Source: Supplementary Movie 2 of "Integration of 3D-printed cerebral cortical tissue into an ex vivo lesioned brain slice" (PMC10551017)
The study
The authors turn human induced pluripotent stem cells into deep-layer or upper-layer cortical neural progenitors, print them as droplets in Matrigel to make small tissues, and place these in a hole about 800 µm wide punched in the cortex of cultured 300 µm brain slices from P8 C57BL/6J mice. They then study implant and host.

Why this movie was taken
It is part of the calcium recordings of implanted slices. The implant was printed from unlabelled deep-layer progenitors only and filmed 5 days after implantation, with no stimulus described. The field covers the implant-host interface, but the frames do not mark it or say which side is which. Fluo-4, a dye that brightens when calcium rises, was loaded into the whole slice, so colour does not separate human from mouse cells. The false colour appears to run from dark blue (low) to yellow-white (high). Single-panel confocal recording at 37 °C, one frame per 1.29 s, clock 0 to 446.34 s. Scale bar 200 µm.

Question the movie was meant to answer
How does the calcium signal of individual cells behave over time on each side of the interface, and is there any relation between cells?

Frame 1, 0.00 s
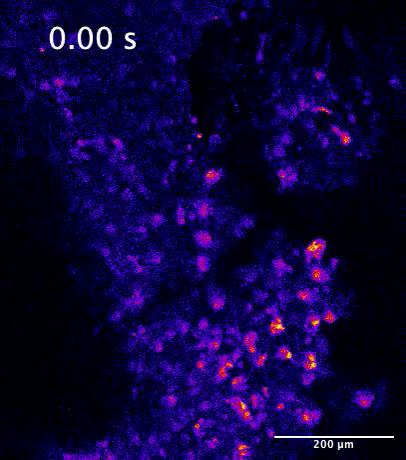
This living graft joins two tissues: human deep-layer cortical progenitors, printed in Matrigel, and the P8 mouse cortex around the punched hole. Five days after implantation, the human side probably holds progenitors and some immature neurons, while the mouse side holds neurons plus glia, probably including astrocytes reacting to the cut. All of them keep resting cytosolic calcium very low. It rises when voltage-gated channels or glutamate receptors open, or when IP3 releases calcium from the endoplasmic reticulum; in other developing cortex, gap junctions and released ATP can pass such rises between cells. With no stimulus described, the recording probes spontaneous activity and whether cells share its timing. At one frame per 1.29 s, it can follow transients lasting seconds but not single spikes.

At the start, the cells differ widely in Fluo-4 signal. Bright cell bodies, roughly 10–25 µm across, crowd one region, while a neighbouring, finely textured area is dimmer and a smaller group lies beyond a dark gap. The bright cells could be caught mid-transient, hold high resting calcium because of stress, or simply have loaded more dye. One frame cannot separate these, show coordination, or tell human from mouse, and the dark gap need not be the interface.

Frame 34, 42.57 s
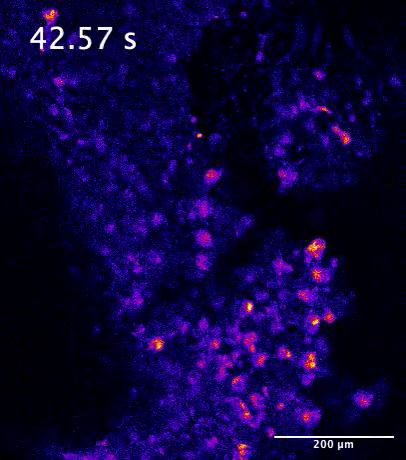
Individual cells now raise calcium one at a time, and each rise is slow. In the crowded region, a thin process brightens by 14.19 s, before the adjoining cell body, which flares by 20.64 s and is still bright, though fading, more than 20 s later. If the two belong to one cell, calcium probably rose in the process first. A second cell about 170 µm away rises by 28.38 s, and a third, far off in the dimmer tissue, between 36.12 and 42.57 s. Cells between them stay quiet, which argues against a contiguous wave; three onsets cannot exclude chance or a sparse link.

Plateaus this long suggest IP3-driven store release, as known in progenitors and astrocytes, or sustained depolarisation of immature neurons, rather than single spikes. Meanwhile a few initially bright cells fade over tens of seconds, so those were probably caught mid-transient. Many others barely change, favouring heavier dye loading or steadily high calcium.

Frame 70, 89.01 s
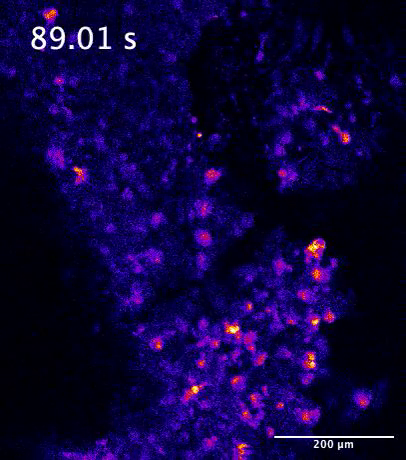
Cells on both sides of the dark strip between the crowded and dimmer tissue begin new calcium rises, and their timing starts to look loosely matched. A small crowded body leads at about 70 s. A branched cell in the dimmer tissue and an elongated cell in the crowded region, roughly 400 µm apart, follow at about 75 and 77 s, and both remain high at 89.01 s. By then more cells have risen, including a diffuse one about 45 µm from the branched cell and a bright crowded body about 120 µm from the elongated one, both near 85 s.

If the close dimmer-tissue pair is linked, the roughly 12 s lag implies about 4 µm/s, slower than the 9–23 µm/s of waves in cultured astrocytes [PMC5640625], so slow ATP signalling or chance is likelier than electrical coupling. The distant coincidence could likewise be chance, since most intervening cells stay quiet. Earlier responders fade at different rates: the far cell in the dimmer tissue holds its plateau longest but has lost nearly half its rise by 89.01 s. The branched shape hints at glia but does not settle species.

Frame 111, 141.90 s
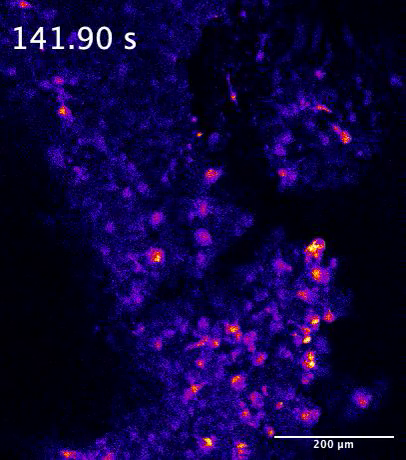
Cells on both sides of the dark strip again raise calcium almost together. A rounded cell in the dimmer tissue and one deep in the crowded region, about 325 µm apart, climb in parallel, half-way up at about 98 and 101 s. The first stays high to 141.90 s, while the second is fading by then. The earlier branched and elongated responders decline, so cytosolic calcium is being cleared, probably by pumps and store refilling.

This second near-coincidence is weakened by two other crowded cells that rise at about 93 s, just before the pair. Further cells switch on at scattered times: one at the crowded region's far edge at about 115 s, one in the dimmer tissue at about 120 s, a small crowded body by 132.87 s, and a thin cell in the gap between the dimmer tissue and the smaller group by 141.90 s. With onsets this frequent and plateaus this long, some pairs would match by chance, and no wavefront connects them. Repeated pairing of the same cells would argue better for coupling. The thin cell shows that this gap is not empty; its slender process could belong to a migrating cell or glia.

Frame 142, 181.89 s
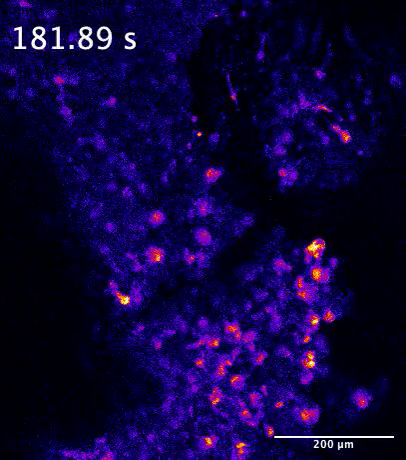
A third near-coincidence spans the two main regions, and this time three cells share it. A cell at the dimmer tissue's edge, another dimmer-tissue cell about 130 µm from it, and a crowded cell about 200 µm from the edge cell are all half-way up between about 161 and 165 s. The second dimmer cell rises fastest, in a few seconds; the edge cell reaches its maximum by about 172 s and holds it, while the crowded cell climbs over some 20 s. That crowded cell was already high when recording began and cleared by about 80 s, so it is firing again. In the edge cell the body leads and its process brightens 5–8 s later, the reverse of the early process-first event, so activation need not start in one compartment. A fast rise with a long plateau fits regenerative IP3-driven release, although sustained calcium entry could also produce it.

Within the crowded region, a body about 40 µm from that cell fires first, at about 145 s, and another about 50 µm away follows at about 174 s. These lags, 13–17 s, resemble the earlier close pair's and weakly favour slow local signalling such as ATP. However, the earlier cross-region partners do not fire together again, and several older responders fade independently, so stable long-range coupling remains unsupported.

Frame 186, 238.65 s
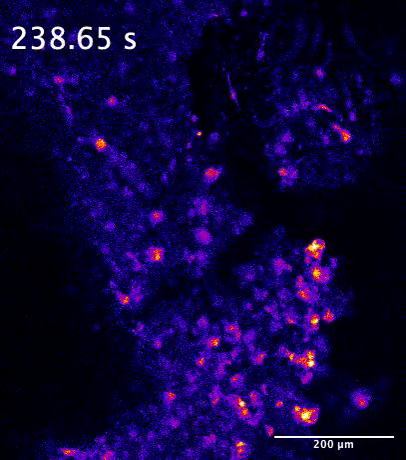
Calcium activity now weighs toward the crowded region, where cells fire in scattered succession rather than as a front. A process-bearing cell there jumps between 181.89 and 190.92 s, body and process together, then decays over more than 40 s. This fast rise and slow fall again fits store release followed by gradual pump clearance, though slow channel closure would look similar.

Along that region's edge, a large body steps up from about 195 s, climbs to a peak near 222 s and stays very bright; a second site about 95 µm away switches on at about 212 s. A cell between them barely changes, so direct relay is unproven.

Two crowded sites now fire again to nearly their earlier height, both at about 221 s: the small body that led at 70 s, and the far-edge site last active at about 115 s. Equal heights with different waiting times suggest that each cell refills its stores on its own clock. Another crowded cell, high when recording began, is brightening again by 229.62 s and still climbing at 238.65 s, just as a cell nearly 500 µm away in the dimmer tissue turns on. With onsets this frequent, I would still call that chance. The dimmer tissue's edge cell fades after a plateau of roughly 40 s, and the group beyond the gap shows no clear onset, so activity is local, not tissue-wide.

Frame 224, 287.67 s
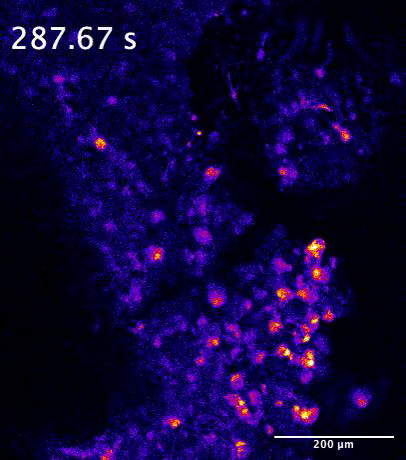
Calcium activity now concentrates in one neighbourhood of the crowded region, the tightest cluster of onsets so far. Two bodies about 85 µm apart and a third, about 45 µm from one of them, are all half-way up within about 3 s, near 271–274 s. A fourth, lying among them, starts only about 15 s later and is bright by 287.67 s. The slow last step resembles the earlier close pairs and could be ATP evoking IP3-driven release. The first three are too nearly simultaneous for a relay at a few µm/s, so a shared input, fast coupling or chance fits them better. Some neighbours stay unchanged and no front sweeps through.

Most of these cells are firing again. One of the first pair last rose at about 132 s and reaches nearly the same height now, while the third and fourth were high when recording began and had since cleared. Repeated, similar-sized rises point to a refillable store rather than to damage.

A rounded cell in the dark strip between the crowded and dimmer tissue goes from near-invisible to bright within 8 s, about 110 µm from the nearest cluster cell. It too was visible at the start and had faded by about 45 s, so it has been present throughout at low calcium. Elsewhere in the crowded region, another cell climbs more slowly, beginning by 246.39 s. The dimmer tissue shows no clear onset, and the group beyond the gap stays steady, so the burst does not recruit it.

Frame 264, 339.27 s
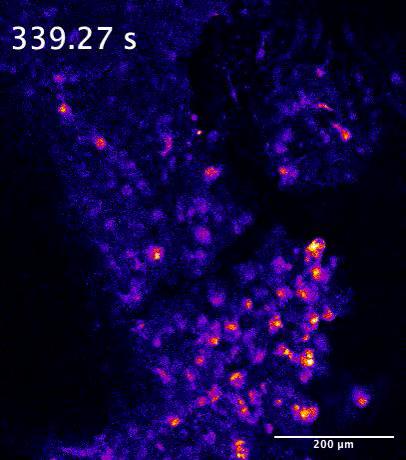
Calcium activity moves to a neighbouring part of the crowded region, where two cells about 55 µm apart are bright by 296.70 s. One jumps from near baseline at about 294 s: it is the movie's first responder, firing again after about 277 s and to nearly the same height. This time its body begins to rise before its process, so the same cell can start from either compartment. The other was already rising by 287.67 s. The first extends its thin process toward a third cell about 45 µm away, which climbs gradually and is still rising past 313.47 s, toward a maximum near 330 s. Local contact, perhaps through gap junctions, therefore becomes as plausible as released ATP, although overlap could mimic a link: this cell showed no such rise after the first firing, and nearby cells stay quiet.

The dimmer tissue resumes firing. A small cell and an elongated one, about 110 µm apart, rise together at about 302 s, and two crowded cells rise within about 3 s of them. The small one, which was also active at the start, largely fades within about 20 s; the elongated one persists. Another dimmer cell flares at about 326 s, repeating its rise of about 120 s, and remains high, so clearance or continued drive differs between cells.

The rounded cell in the dark strip and some of the earlier cluster decline as late crowded cells switch on. Beyond the gap, the group stays steady, keeping recruitment local.

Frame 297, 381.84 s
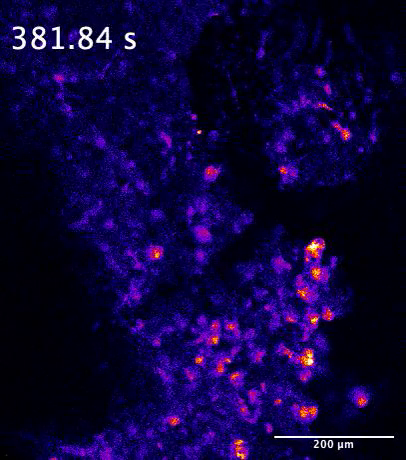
Crowded cells now start a new local sequence while most earlier responders clear their calcium. Next to a cell that is already active, one body brightens by 345.72 s. A second, about 65 µm away, peaks by about 356 s, and a third, about 40 µm further on, is on by 367.65 s. Lags of about 8 and 13 s imply roughly 3–8 µm/s. The last two cells fired earlier in the same order, at about 145 and 161 s, so part of this sequence has repeated. That modestly strengthens the case for slow local signalling through ATP or gap junctions. Yet the second cell also rose at about 85 s without the third following, although the third had only just cleared and may have been refractory, and bodies among them stay unchanged.

Elsewhere in this region, a cell that has been clearing since about 300 s nears baseline as a neighbour about 25 µm away switches on by 374.10 s. A handoff is unlikely, because that neighbour is making its third rise, each about 151 s after the last and of similar height; it seems to follow its own slow cycle.

In the dimmer tissue, two responders return close to baseline at different times while two others hold, so clearance appears cell-specific. A faint elongated process there brightens late. Beyond the gap, two small sites rise modestly, one from about 347 s and another from about 374 s, so that group is weakly active rather than silent.

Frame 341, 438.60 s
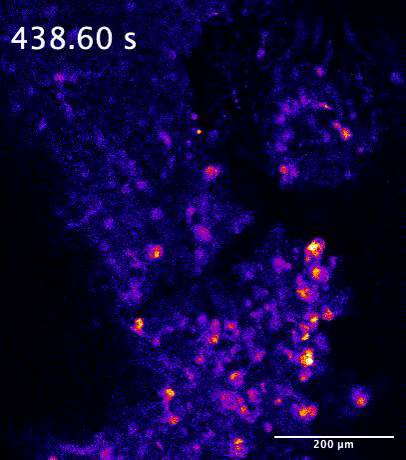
Scattered crowded cells are still switching on individually, without forming a wave. At that region's border with the dimmer tissue, a process-bearing cell rises by about 404 s, peaks near 412 s and stays high to the end of the interval, consistent with store release prolonged by continued release or calcium entry. A small site at the region's opposite edge, nearly 280 µm away, rises about 10 s earlier. It is firing for the third time, after about 139 and 122 s, and the cells between show no matching rise, so its own cycle explains its timing better than a link to the border cell.

Another cell, about 125 µm from the border cell, jumps between 419.25 and 429.57 s. This is the process-bearing cell that fired at about 187 s, again reaching a similar height. Its process points toward a body about 45 µm away that was already bright and barely changes, so apparent contact need not mean shared calcium. A broader, fainter patch roughly 100 µm away rises at about 430 s.

Several cells of the earlier clusters clear their calcium, and one small site beyond the gap fades while another begins a slow climb. In the dimmer tissue one small body rises modestly. Overall, the recording favours asynchronous, repeating activity with possible local links over tissue-wide synchrony, and cannot establish human–mouse coupling.

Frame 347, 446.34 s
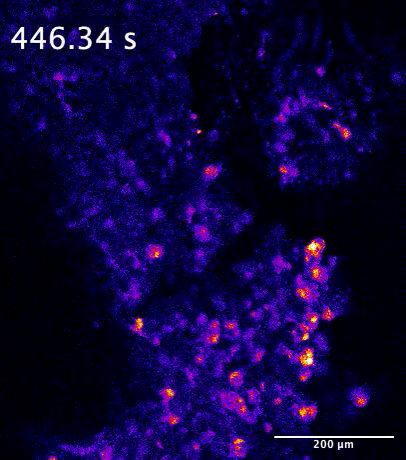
The tissue ends the recording still active: even in these last 8 s calcium keeps rising in a few cells. The clearest is in the group beyond the gap, where a small cell that had been creeping upward climbs steeply from about 436 s and reaches its highest level in the final frames, the fastest large rise that group shows. Its neighbour brightens slightly with it. In the crowded region, a cell that was high at the start and again near 249 s begins a third climb beside the broad patch, and small sites near the region's edges also drift upward. The slow creep before the steep rise suggests calcium building to a threshold, as in regenerative store release, though gradual depolarisation could look similar.

Other active cells hold or start to clear. The border cell stays high more than 30 s after its peak, and the broad patch persists. The process-bearing cell that jumped before 429.57 s dims, slightly in its body and more strongly along its process. Thin processes have more membrane per volume, so pumps probably clear calcium faster there, though low signal could exaggerate this.

Irregular, cell-by-cell firing thus continues in separate places with no shared silence. Across the movie, slow asynchronous transients that recur in the same cells dominate, with clustered onsets that hint at local signalling. Showing human–mouse coupling would require cell identity, repeated correlations and a perturbation such as blocking gap junctions or ATP receptors.

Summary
The preparation joins human deep-layer progenitors to injured P8 mouse cortex. Its cells keep cytosolic calcium low, raise it through store release or channel entry, then clear it with pumps. Most rises here take several seconds, decay over tens of seconds to more than a minute, and affect single cells. IP3-driven release is the likeliest source: in striatal slices, similarly slow transients in neurons and astrocytes persist without action potentials and depend on stores and IP3 receptors [PMC3893197]. Sustained depolarisation remains possible.

Cells first switch on one at a time (17–43 s). Cells of the dimmer and crowded regions then rise nearly together, in different pairs (about 70–77, 93–101 and 161–165 s). From about 182 s, activity favours the crowded region, with local groups at about 271–289, 289–294 and 337–361 s. The dimmer tissue resumes at about 302–326 s. The group beyond the gap shows weak rises from about 347 and 374 s, and one clear rise in the last seconds. Many cells fire again, often to nearly the same height. No front crosses the tissue.

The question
The movie answers this partly. It clearly shows individual, mostly asynchronous transients that recur in the same cells: 0.00, 141.90, 238.65, 381.84 and 446.34 s show different sets of active cells. Responses by side cannot be assigned, because neither the interface nor species is marked; the crowded and dimmer regions may not correspond to implant and host.

Relations between cells are only suggested. Within the crowded region, onsets less than 100 µm and 20 s apart are somewhat commoner than shuffled timing predicts (45 pairs against about 30), but not clearly so below 60 µm. This fits weak local signalling or shared excitability better than a strict nearest-neighbour relay. One two-cell sequence there ran twice in the same order (about 145–161 and 348–361 s). Across the two main regions, matches are no commoner than chance: 9 of 20 dimmer-tissue onsets fall within 3 s of a crowded onset, with about 9 expected. Human–mouse coupling is therefore not shown.

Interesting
At least a dozen sites fire two or three times, at intervals from about 60 to 280 s. One crowded body rises at about 70, 221 and 372 s; another at about 132, 271 and 393 s; the first responder at 17 and 294 s. Each mostly repeats a similar height. This could reflect slow store refilling with cell-specific clocks, or intermittent input. I am sure of the recurrence; two or three events per cell do not prove a rhythm. Test: hour-long recordings with store-pump, mGluR5 or sodium-channel block.

One rounded cell in the dimmer tissue rises at about 98 s and stays high to 446.34 s. It could have sustained calcium entry or be failing to clear calcium through injury. I am confident of the persistence, not the cause. Test: ratiometric calcium imaging with a death dye, then calcium removal.

Several bright cells along the crowded region's outer edge do not just stay bright: two roughly double their signal steadily, and an isolated cell beyond the edge more than doubles. Other cells stay flat or dim, so this is not general brightening. Slow calcium overload, continued dye uptake or local focus drift could explain it; I cannot choose. Test: a genetically encoded ratiometric sensor with injury and species markers, with depth tracked.

